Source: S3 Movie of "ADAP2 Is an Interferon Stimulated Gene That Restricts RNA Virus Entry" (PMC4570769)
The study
The authors examine ADAP2, a human protein that acts as a GTPase-activating protein for the small GTPase Arf6 and binds the membrane lipids PI(3,4,5)P3 and PI(3,4)P2. They ask where it is in cells, how it behaves there, and whether expressing it affects infection by several RNA viruses.

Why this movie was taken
It is part of the basic description of ADAP2 in living cells; the authors also used such movies to track single particles. Cultured human U2OS cells were transfected with ADAP2 fused to the red fluorescent protein DsRed; no virus or drug is mentioned. Left panel: DsRed-ADAP2 (red), showing where the expressed fusion protein is. Right panel: the same field in differential interference contrast (DIC, grey), showing cell outlines and internal texture. Filming began about 48 h after transfection at 37°C, one image every 10 min. The file repeats frames (about 91 distinct images); total real duration is uncertain. No clock or scale bar is visible in the frames supplied.

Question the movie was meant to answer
Where is DsRed-ADAP2 in the cell, and how, if at all, do the structures carrying it move over time?

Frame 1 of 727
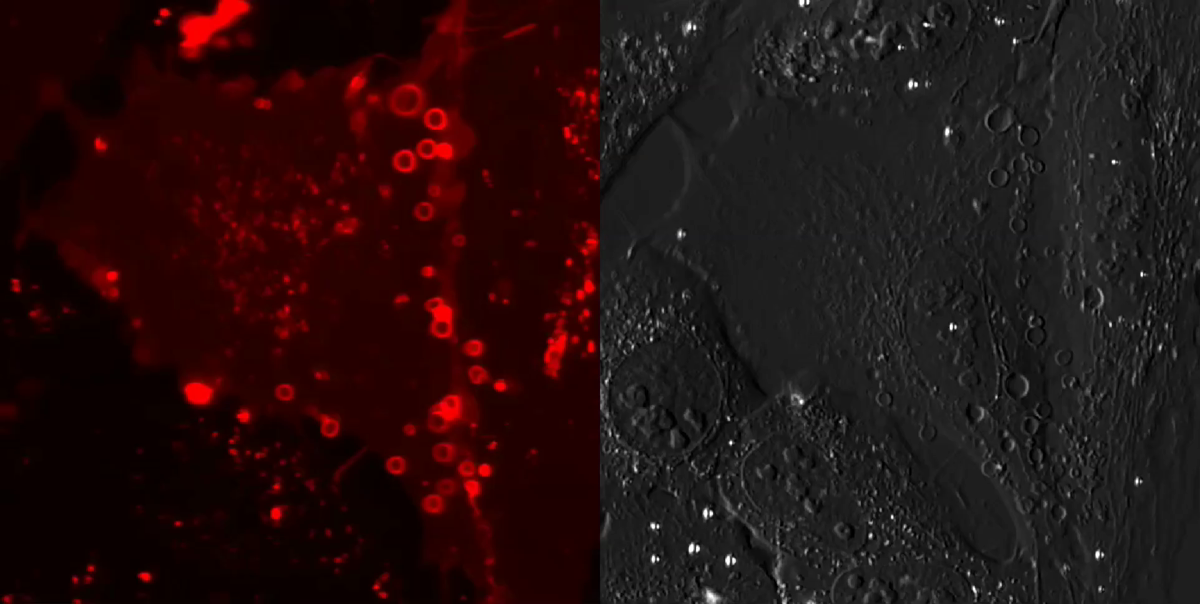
This cell takes up membrane and fluid from its surface and sorts them through internal vesicles, and the question is where ADAP2 sits in that traffic. Arf6, when GTP-bound, promotes actin remodelling and membrane recycling at the plasma membrane. ADAP2 speeds GTP hydrolysis on Arf6, switching it off, and can dock on membranes rich in PI(3,4,5)P3 and PI(3,4)P2, lipids known from other work to mark ruffles and newly formed macropinosomes.

At the start, about 48 h after transfection, DsRed-ADAP2 is already divided among several pools. It coats round vesicles as sharp rings around dark interiors, so it sits on the limiting membrane rather than filling the lumen. Many rings match smooth, round vesicles in DIC, while some DIC vesicles appear to carry little ADAP2. The coated vesicles cluster along one border of the broad, flat cell; small puncta scatter through its interior, over a faint diffuse pool that is probably cytosolic.

Their size and peripheral position suggest macropinosomes, though swollen endosomes caused by overexpression are possible. The solid, very bright bodies may be crowded vesicles or aggregates of DsRed, which tends to tetramerise. One frame cannot show whether rings form at the edge, move inward, or mature into puncta; the coming frames test this.

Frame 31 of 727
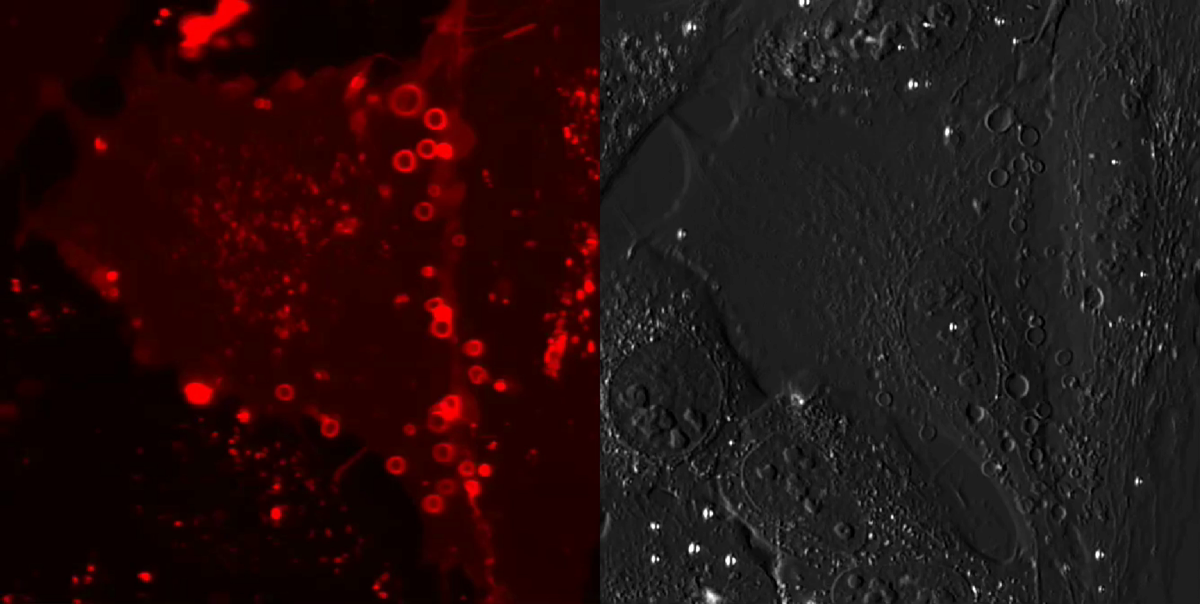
The system shows no visible change over this interval, and that stillness should not be read as arrested traffic. The ADAP2-coated rings along the cell border, the crowded bright bodies and even the individual small puncta in the interior keep the same positions, sizes and brightness, and the vesicles in DIC are just as fixed.

In living cells at 37°C, small endosomes normally jostle or travel along microtubules within seconds to minutes, so a scattered population would hardly keep its exact arrangement across even one 10-minute step. The likeliest explanation is that these frames repeat a single recorded image. This interval therefore cannot tell us whether ADAP2 stays stably on the vesicle membranes, or whether the vesicles form at the edge, move inward or fuse; that needs genuinely new time points.

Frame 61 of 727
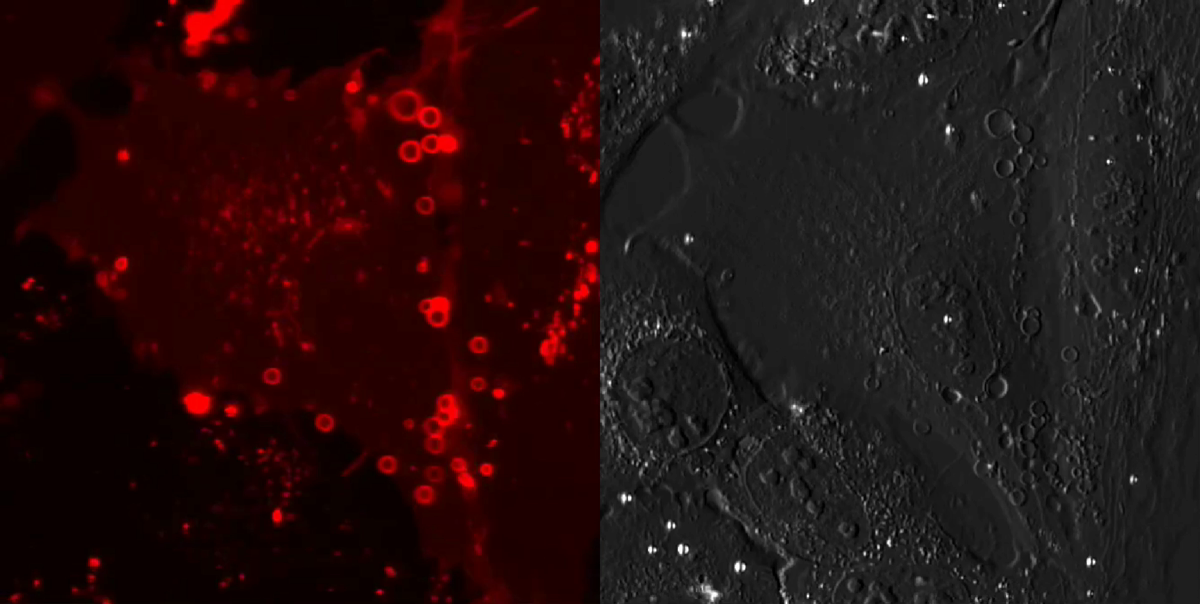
The vesicle system is moving, but in two modes. The large ADAP2-coated vesicles persist and shift only slightly, keeping their sharp rims: one below the puncta field moves a little further into the cell, and several in the lower border cluster pack into a closer chain without visibly fusing. The small interior puncta rearrange so much that individuals cannot be followed, and some now appear as short streaks. These are probably small or tubular endosomes carried along microtubules, though motion during exposure could also stretch them.

A small coated ring at the border is lost, as is a large DIC vesicle that carried little ADAP2; shrinkage, fusion or leaving focus could each explain this. Another ADAP2-poor vesicle persists closer to the nucleus, so vesicle size alone does not determine coating. Differences in membrane lipids or maturation are possible.

The rearrangement occurs in one step and then holds, supporting repeated images. Formation at the edge and sustained inward transport remain undemonstrated.

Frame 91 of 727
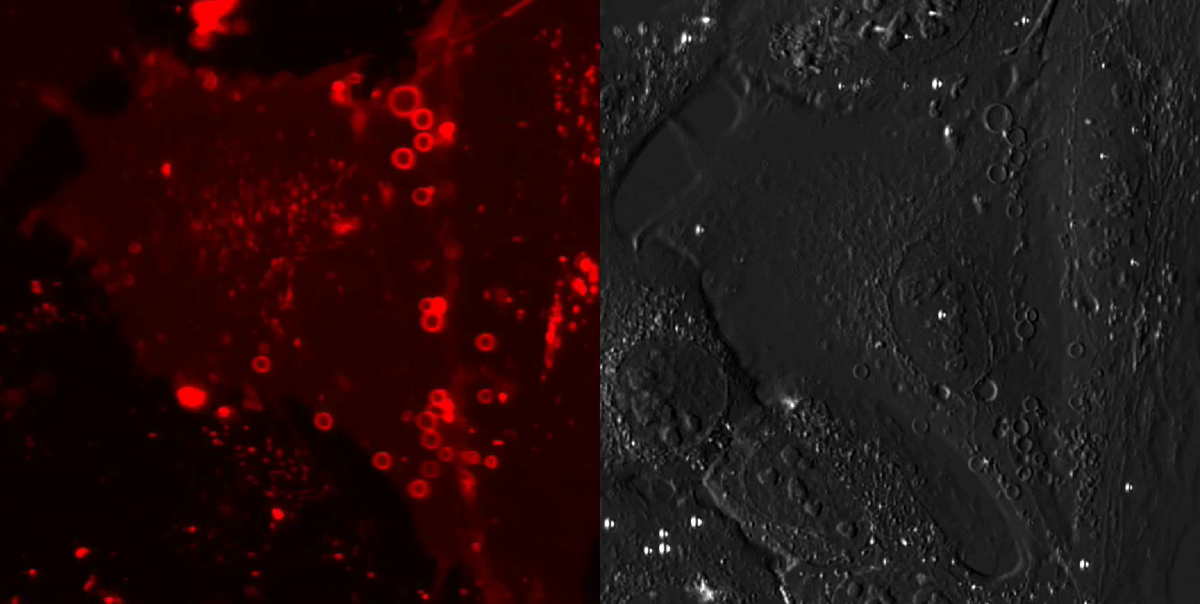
The large ADAP2-coated vesicles behave as long-lived, separate compartments: nearly all the rings carry through this step with similar diameters and sharp rims. Most of their small displacement is shared with neighbours and with the cell's own nucleus, while the field as a whole stays still, so the cell interior is shifting rather than the stage. The ring below the puncta field moves up again, but the nucleus shifts the same way and the distance between them is unchanged, so this is not evidence of transport toward the nucleus.

Contacts between compartments change. In the upper cluster a solid bright body parts from the ring it abutted, so the two had not fused, while a small punctum now touches the rim of the next ring down. That could be docking, budding or chance overlap.

In the strip of bright bodies beyond the vesicle-rich border, a compact clump spreads into a line of smaller bodies. This favours crowded, mobile vesicles over one solid DsRed aggregate, perhaps strung along a cytoskeletal track. The interior puncta reshuffle and the streaks largely give way to dots, consistent with rapid motility. The vesicle beside the nucleus stays ADAP2-poor.

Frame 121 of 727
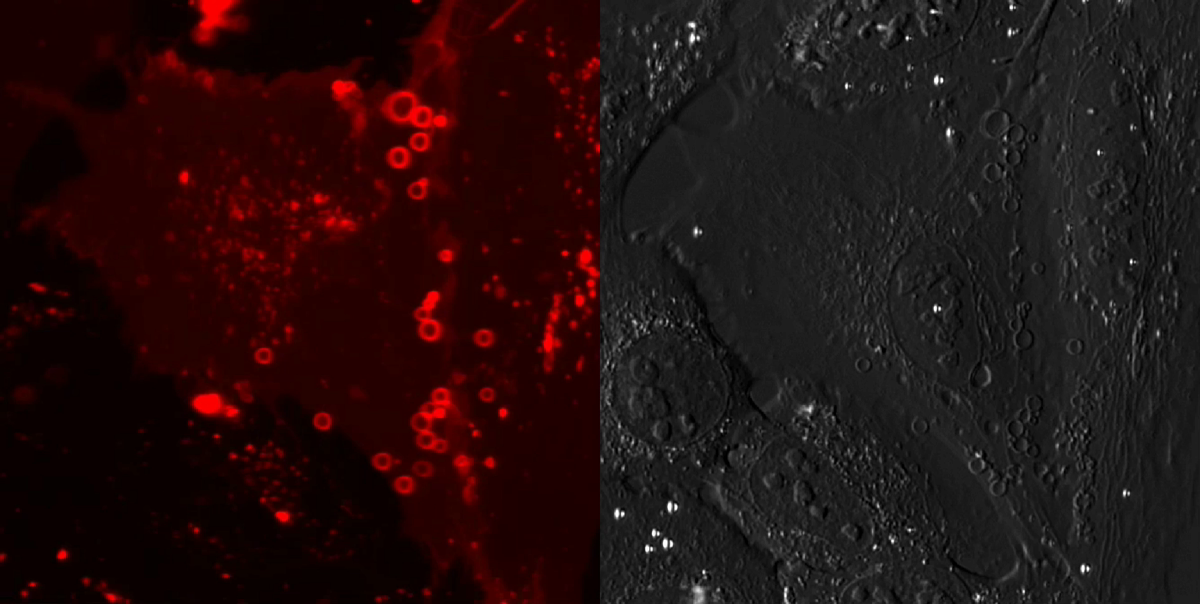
The larger ADAP2-coated vesicles keep their membrane coat and their identity while being repositioned one by one. Most rings persist with similar diameters, but they no longer simply drift together: one at the edge of the lower border cluster shifts sideways, keeping its distance from the nucleus, while the ring below the puncta field moves toward that field for a third time. Much of that ring's step matches a shift of the cell's own nucleus in the same direction, so movement of the whole cell interior explains it at least as well as motors acting on the vesicle.

The small punctum touching a ring in the upper cluster has travelled with it, making docking or a persistent membrane connection likelier than chance overlap. In the middle cluster, bright bodies beside the paired rings rearrange into a short stack, again showing mobile, separable compartments. The interior puncta again reshuffle beyond tracking and look more discrete, although a focus shift could contribute.

The vesicle beside the nucleus moves slightly and remains ADAP2-poor, so proximity to coated vesicles has not brought it a coat.

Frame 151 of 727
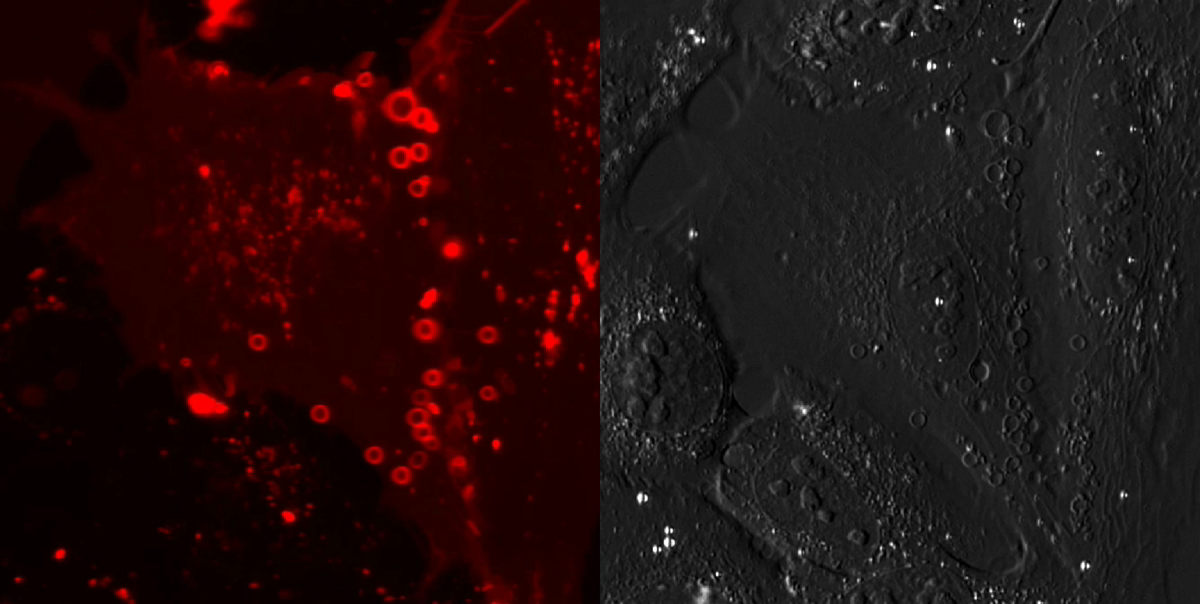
ADAP2-coated vesicles keep changing partners, and one border vesicle becomes much brighter. Between the upper and middle clusters, a small DsRed-ADAP2 body roughly doubles in brightness and area at a site where DIC shows a small, round vesicle. It is probably a vesicle gaining coat or small coated neighbours, rather than a free aggregate.

A possible vesicle origin appears at the cell margin: a small coated ring sits beside the bright body on the upper edge, where none was resolved before, and new puncta dot that edge. A forming macropinosome would fit, but so would a ring separating from that lobed body or moving into focus.

In the upper cluster, two separate rings come to lie side by side with both rims intact, so contact has not meant fusion. In the middle cluster, the stacked bright bodies become one elongated mass and the smaller paired ring is lost while its partner's rim looks thicker. Fusion is possible but was not captured.

The ring below the puncta field moves toward it for a fourth time, yet the nucleus moves too and the distance between them stays the same, so directed transport is not shown. Interior puncta again reshuffle, some into short rows, perhaps along microtubules. The vesicle beside the nucleus remains ADAP2-poor.

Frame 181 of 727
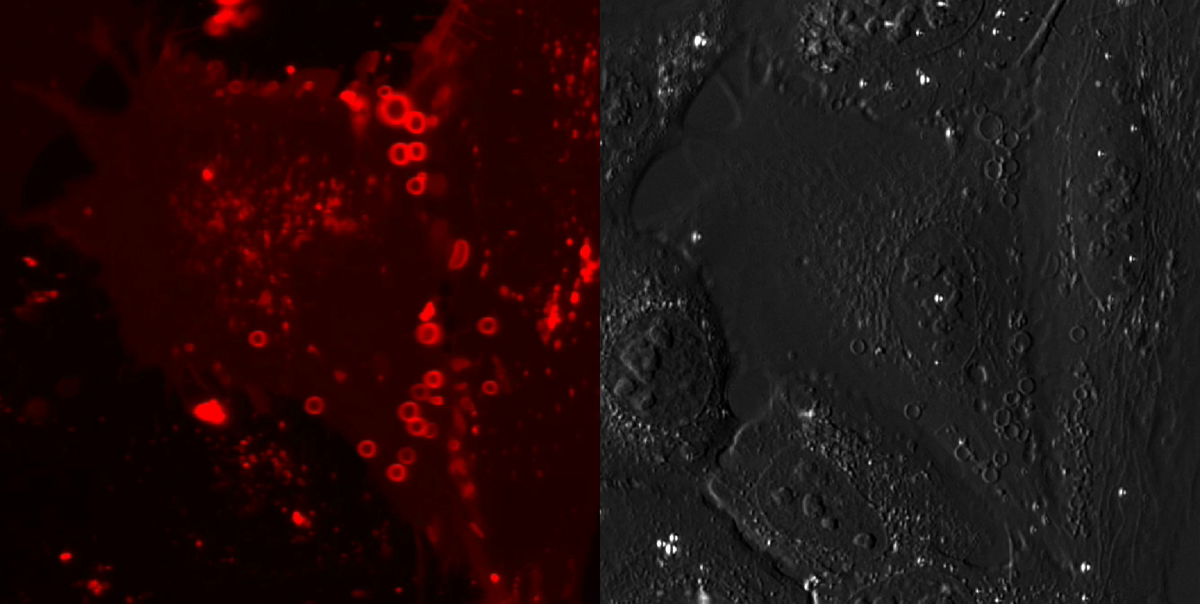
ADAP2-coated compartments continue to change shape and contacts. Between the upper and middle clusters, the solid bright body is replaced by a dimmer, elongated ring with a dark interior, and DIC now shows an elongated outline there in place of the small round vesicle. If it is the same body, ADAP2 coats a deformable, membrane-bound vesicle there, not a DsRed aggregate; a focus change or a replacement vesicle remains possible.

The small ring at the upper margin is gone from its place, and a similar ring now touches the largest vesicle. This fits inward movement and docking, but the transfer was not seen. Their rims remain distinct, so there is no evidence of fusion. In the middle cluster, the elongated bright mass closes onto the ring below it.

The upper cell edge puts out more fine protrusions and membrane folds, suggesting active actin remodelling. The ring below the puncta field barely advances, by the same small amount as the nucleus, while several lower-border rings move inward further. No single vesicle is therefore singled out for directed transport. Interior puncta reshuffle again.

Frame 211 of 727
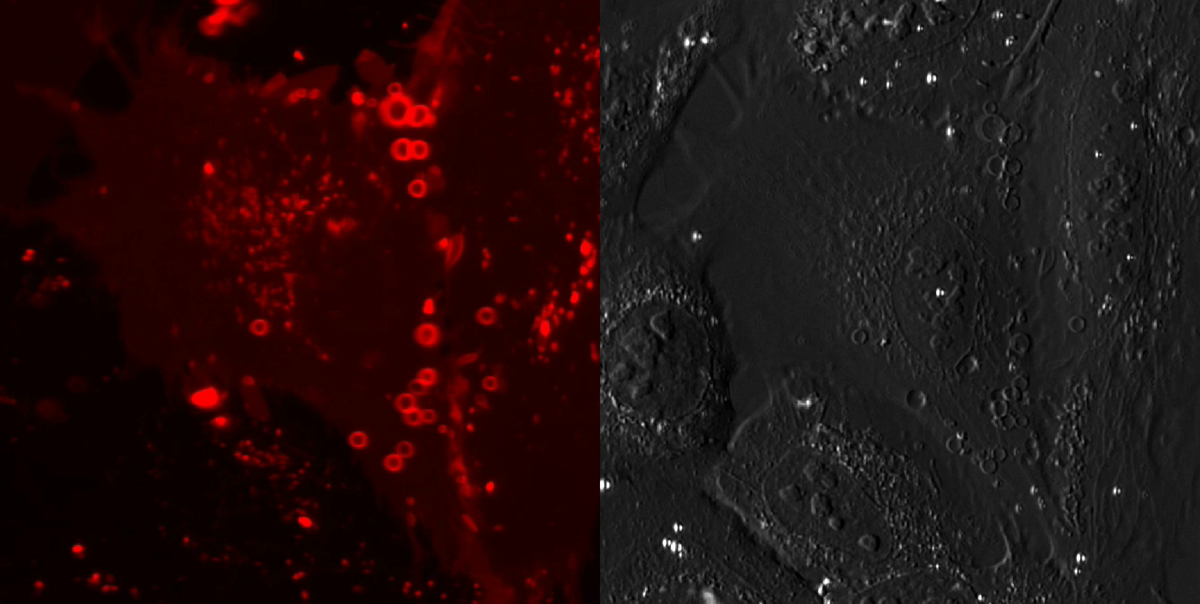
One ADAP2-coated vesicle has most likely lost its coat. The ring on the lower cell border disappears from the DsRed signal within a single step, its rim falling to about the level of the surrounding cytosol, while DIC still shows a round vesicle of similar size about one vesicle diameter or less from its former place. Neighbouring rings keep bright rims, so a general loss of focus does not explain it, and the vesicle now looks more refractile in DIC, like the other ADAP2-poor ones. ADAP2 could be leaving as its phosphoinositides are consumed; a swap of vesicles between images cannot be fully excluded.

In the middle cluster, the bright body draws away from its ring, so closer contact was not fusion. The punctum long attached to the upper ring is gone, through detachment, absorption or focus change.

The elongated ring narrows to a pointed crescent with a thin tail, matched by a leaf-shaped outline in DIC. Similar shapes appear along the margins, so it may be a flattened vesicle or a membrane fold.

The ring below the puncta field advances together with lower-border rings and a bright marginal body. The cell's own nucleus shifts the same way, while the neighbouring cell's nucleus hardly moves. This favours movement of the cell interior or border retraction over selective transport. Interior puncta regroup into finer rows, perhaps along microtubules.

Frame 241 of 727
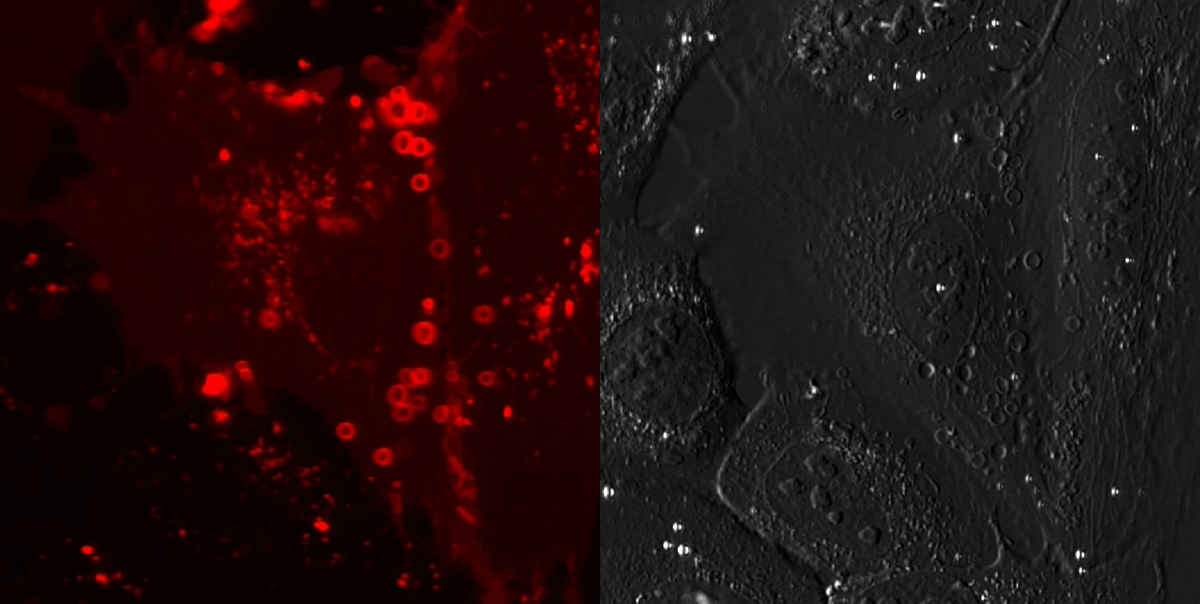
One ADAP2-coated vesicle at the border appears to round up. Where the pointed crescent lay, a round, thin-rimmed ring has appeared, with a matching smooth vesicle in DIC. Because DIC already showed a small round vesicle near this site before the crescent formed, a single vesicle that flattened and then recovered is at least as likely as a ruffle that closed into a macropinosome. Closure itself was not captured, and arrival of another vesicle remains possible. A second new ring sits beside the folds on the lower border, and small rings appear at the tip of a leaf-like fold on the opposite margin; these are better candidates for new vesicles.

A refractile, ADAP2-poor vesicle now lies against the lower nuclear edge, in line with inward movement of the vesicle that had just lost its DsRed rim. The older ADAP2-poor vesicle also stays close to the nucleus, so uncoated vesicles gather there.

The older ring below the puncta field now meets the puncta at its lower end, allowing docking but not proving exchange. Puncta line up along the nuclear edge, probably on a microtubule. The thicker, blurrier rims of older rings may reflect focus.

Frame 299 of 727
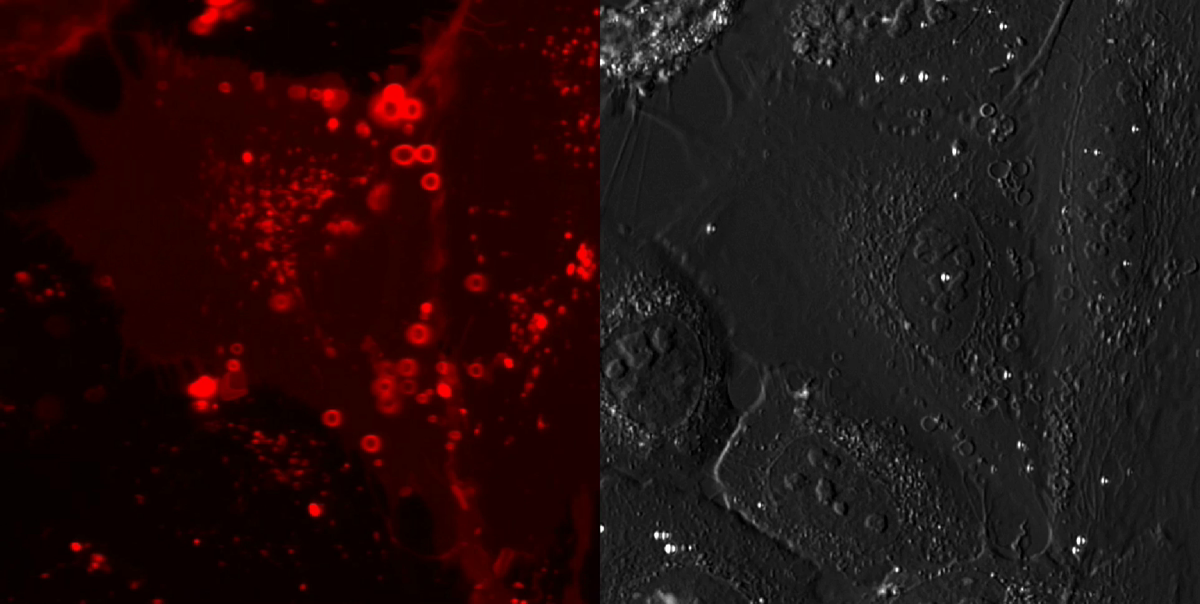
A second vesicle appears to lose its ADAP2 coat. Where the thin-rimmed border ring lay, the DsRed signal gives way first to an elongated, hazy band and then to a faint strip, yet DIC keeps showing a vesicle at that place, first round and then smaller. The rim loses more than half its strength over these two steps while other rings stay bright. Release of ADAP2 from a persisting vesicle therefore explains the loss better than reopening or collapse of a macropinosome, although a change in vesicle height could contribute.

Evidence for vesicle release from the margin comes from the leaf-like fold on the opposite side: a ring that overlapped it now lies separate and further into the cell, matched by a small vesicle in DIC, while a second ring remains against the fold. Small rings and rounded bodies also replace much of the bright mass on the upper edge.

Two overlapping rings in the upper cluster spread into a just-touching pair with both rims intact, so long contact again did not mean fusion. Lower-border rings shift together, consistent with flow or border movement. The interior puncta reshuffle, and the row along the nucleus has largely dispersed.

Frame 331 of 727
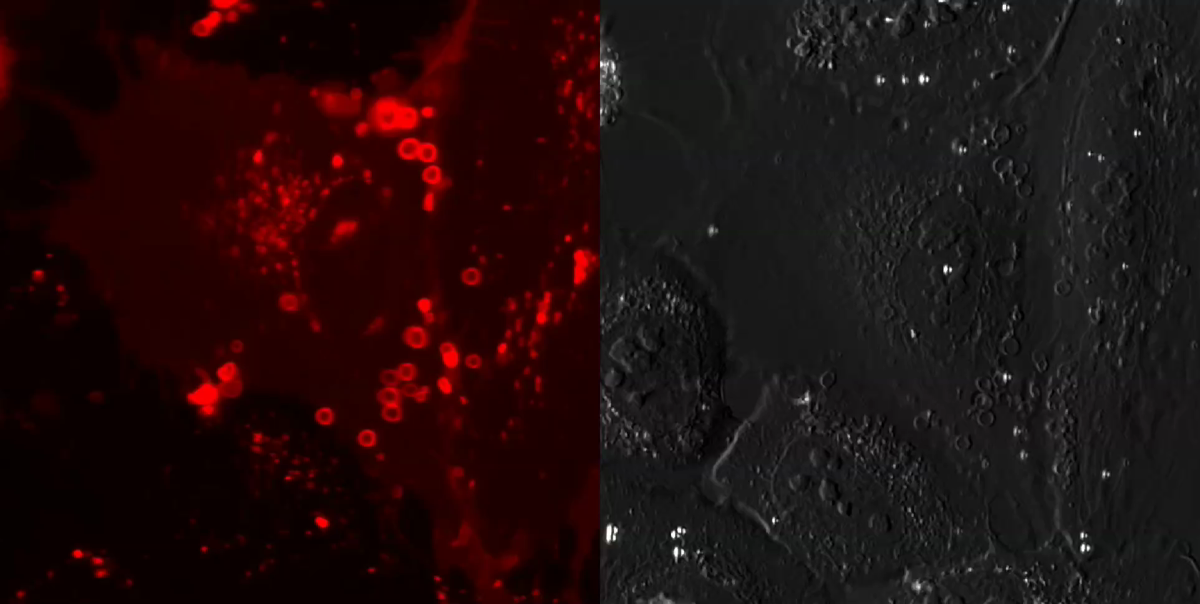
ADAP2-coated vesicles stay individual even when crowded. The hazy mass in the lower border cluster now resolves into several thin-rimmed rings, with round vesicles at matching places in DIC. A better focal plane probably explains this, supporting the view that earlier thick, blurred rims were not a thicker coat. In the upper cluster, three rings close into a touching chain with their rims still visible, and a solid elongated body appears just below. It could be a tubule, a fold or a newly arrived vesicle.

The border vesicle that had lost its DsRed rim is no longer at the border; DIC shows an uncoated vesicle nearer the nucleus instead. Inward movement after coat loss would fit, though identity is unproven across so large a step.

At the opposite margin, the ring separated from the leaf-like fold persists, while the ring against the fold becomes larger and brighter, suggesting growth or fuller coating. Small rings on the upper edge have mostly given way to haze, so many marginal structures are short-lived or leave focus.

Interior puncta occupy a narrower field, some in an arc along the nuclear edge, probably on microtubules; the nucleus itself also moves alongside them. The ring below slides along the nuclear edge at unchanged distance, while lower-border rings move the other way.

